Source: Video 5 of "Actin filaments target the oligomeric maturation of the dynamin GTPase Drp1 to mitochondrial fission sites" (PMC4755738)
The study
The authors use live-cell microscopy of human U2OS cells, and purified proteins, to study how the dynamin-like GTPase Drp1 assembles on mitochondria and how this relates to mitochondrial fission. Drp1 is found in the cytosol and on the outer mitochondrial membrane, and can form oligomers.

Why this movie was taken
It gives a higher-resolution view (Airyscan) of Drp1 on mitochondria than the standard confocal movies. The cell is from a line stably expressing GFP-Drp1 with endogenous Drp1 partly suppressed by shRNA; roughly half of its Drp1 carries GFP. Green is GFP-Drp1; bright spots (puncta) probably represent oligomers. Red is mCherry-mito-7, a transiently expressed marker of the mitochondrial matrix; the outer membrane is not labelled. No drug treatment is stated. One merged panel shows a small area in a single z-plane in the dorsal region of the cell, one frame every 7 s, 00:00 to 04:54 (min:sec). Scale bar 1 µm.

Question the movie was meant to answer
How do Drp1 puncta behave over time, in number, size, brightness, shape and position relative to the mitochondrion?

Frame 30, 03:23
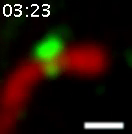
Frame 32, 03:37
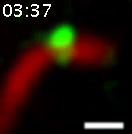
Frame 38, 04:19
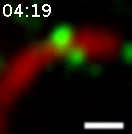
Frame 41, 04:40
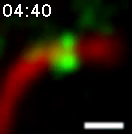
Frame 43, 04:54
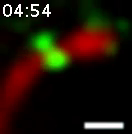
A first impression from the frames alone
The dominant Drp1 assembly changes from the outer to the inner flank within about 20 s, while Drp1 stays on one site. Seen: from 03:09 to 04:19 the outer punctum is the larger. At 04:26 both are bright and directly opposite, at 04:33 the outer one dims and trails while the inner one overlaps the matrix, and from 04:40 to 04:54 the inner one is larger. The pair stays bridged and crosswise throughout. Inference: Drp1 could slide or exchange around the tubule, each side could trade subunits with the cytosol separately, or the tubule could roll about its axis. Nearly equal puncta at 04:26, just before the reversal, would suit a shared structure being redistributed. It matters because a collar that can shift its mass round the tubule behaves more like a fluid or incomplete assembly than a fixed ring.

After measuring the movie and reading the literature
Second Drp1 cluster grows opposite the first
At one narrowed site on one mitochondrion, the fission protein Drp1 starts mostly on one side and over about a minute brightens on the other, ending roughly even; the movie cannot tell new build-up, movement around the tube and rolling of the tube apart.

The tests that would explain this finding cannot be run: there is no volume data, no membrane fiducial and no way to mark one side. What follows is one site on one mitochondrion in one cell.

Drp1 must wrap a mitochondrion to constrict it, so it matters whether a long-lived assembly is a fixed ring. Here two Drp1 foci sit across a narrowed neck from 03:09 to the end, joined by a bridge. The first reader saw the larger focus switch from outer to inner side within about 20 s.

The pixels support part of that. In fits that allow for clipped pixels, the inner focus holds 14-27% of the signal until 03:58, then 25, 30, 33, 42, 44, 66, 48 and 56% from 04:05 to 04:54; the change survives all 18 fit variants. It is gradual. The inner side leads in only 2 of 16 frames, and frame 42, which the first reader was not shown, is equal. 'Becoming two-sided' describes it better than a reversal.

The cause is open. I lean weakly (about 40%) to Drp1 building up on the inner side with some loss from the outer, because the paper documents merging and encirclement and small puncta touch the pair. Several measurements go against this. The fitted sum does not rise significantly (p=0.12), the rise in raw totals is biased by clipping, and the two sides change by similar opposite amounts, +9.1 and -7.5 per frame. Those also suit one pool moving round the tubule (about 30%). The frame-to-frame exchange test cannot separate the two: simulated transfer and independent change give overlapping results. Rolling, tilt or focus shift in the single plane remains at about 25%; matrix brightness does not follow the flank balance, but would not reveal rolling.

Of five other movies, none repeats this at a stationary site. In Video 9 one moving assembly shifts weight from 15% to 73% on one flank, with hand-placed regions. The same neck in this movie was nearly balanced at 02:27 in a poorly resolved fit, then one-sided by 03:02.

The source paper says of this movie that puncta progressively encircle the mitochondrion; its figure stops at 147 s. It says shape change is not characteristic of stable puncta, and its stationary examples are single stills. The nearest paper, from 2026, reports Drp1 circling mitochondria and condensing by rotation at constricted sites. Mobile Drp1 at constrictions is therefore known. What is left is a slow two-sided rebalancing seen once, with its mechanism untested.

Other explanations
1) Redistribution of one pool around the tubule by sliding or rotation (about 30%; inferred). For: sum steady (CV 0.10), similar opposite slopes, bridged foci, published Drp1 rotation at constricted sites. Against: no moving intermediate is seen at 7 s; level anticorrelation also comes from two independent slow trends (simulated r = -0.69). Frame differences neither support nor exclude it.
2) Roll, tilt or focus shift in a single z-plane (about 25%; inferred). For: one plane, pair axis and tip brightness change between frames, outer dip at f41 recovers in 7 s. Against: no relation with matrix focus proxies, which are weak and blind to rolling. Rolling of an asymmetric collar would also keep the sum steady.
3) Clipping or compression artefact alone (about 5%). For: clipping shrinks the outer lead. Against: censored fits keep the change in all 18 variants, and at f41 the outer peak is unclipped and lower (A 201 against 273).

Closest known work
PMC13364638 (Zollo et al., Nat Cell Biol 2026; opened, passages read), nearest. Same: U2OS cells, GFP-Drp1, Drp1 mass moving round mitochondria and 'condens[ing] through rotational movements around the constricted site'. Differs: fast SIM and 3D tracking, sites that go on to fission; no minute-scale two-flank balance in the passages read. Left as new: only a slow two-sided rebalancing at one site without fission during the movie.
PMC4755738 (source, opened): encirclement and reversible merging; no flank change.
PMC7479153 (opened, passages): GFP-Drp1 forms disassembly-refractory oligomers in Drp1-null cells; a tag caution, no flank data in passages read.
PMC5970238 (opened, one passage): Drp1 amounts and diffusion; no flank dynamics there.
PMC12790805 (abstract opening only, not opened): Drp1 lattice without global helical symmetry; structural.

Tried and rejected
- Exchange test on frame-to-frame changes: r = -0.17 (p=0.55; -0.37 and -0.03 in other measures); simulation shows it has no power here, so it is dropped as evidence either way.
- Rise of clipped totals as proof of accumulation: rejected, biased by clipping; the fitted rise is not significant.
- Level anticorrelation as proof of transfer: rejected, independent trends reproduce it.
- Focus proxies: no relation, cannot exclude rolling.
- Clipping as sole cause: rejected by censored fits.
- Red intensity under each focus as a height cue: unusable, outer membrane unlabelled and compression pattern at the neck.
- A 20 s switch: rejected.

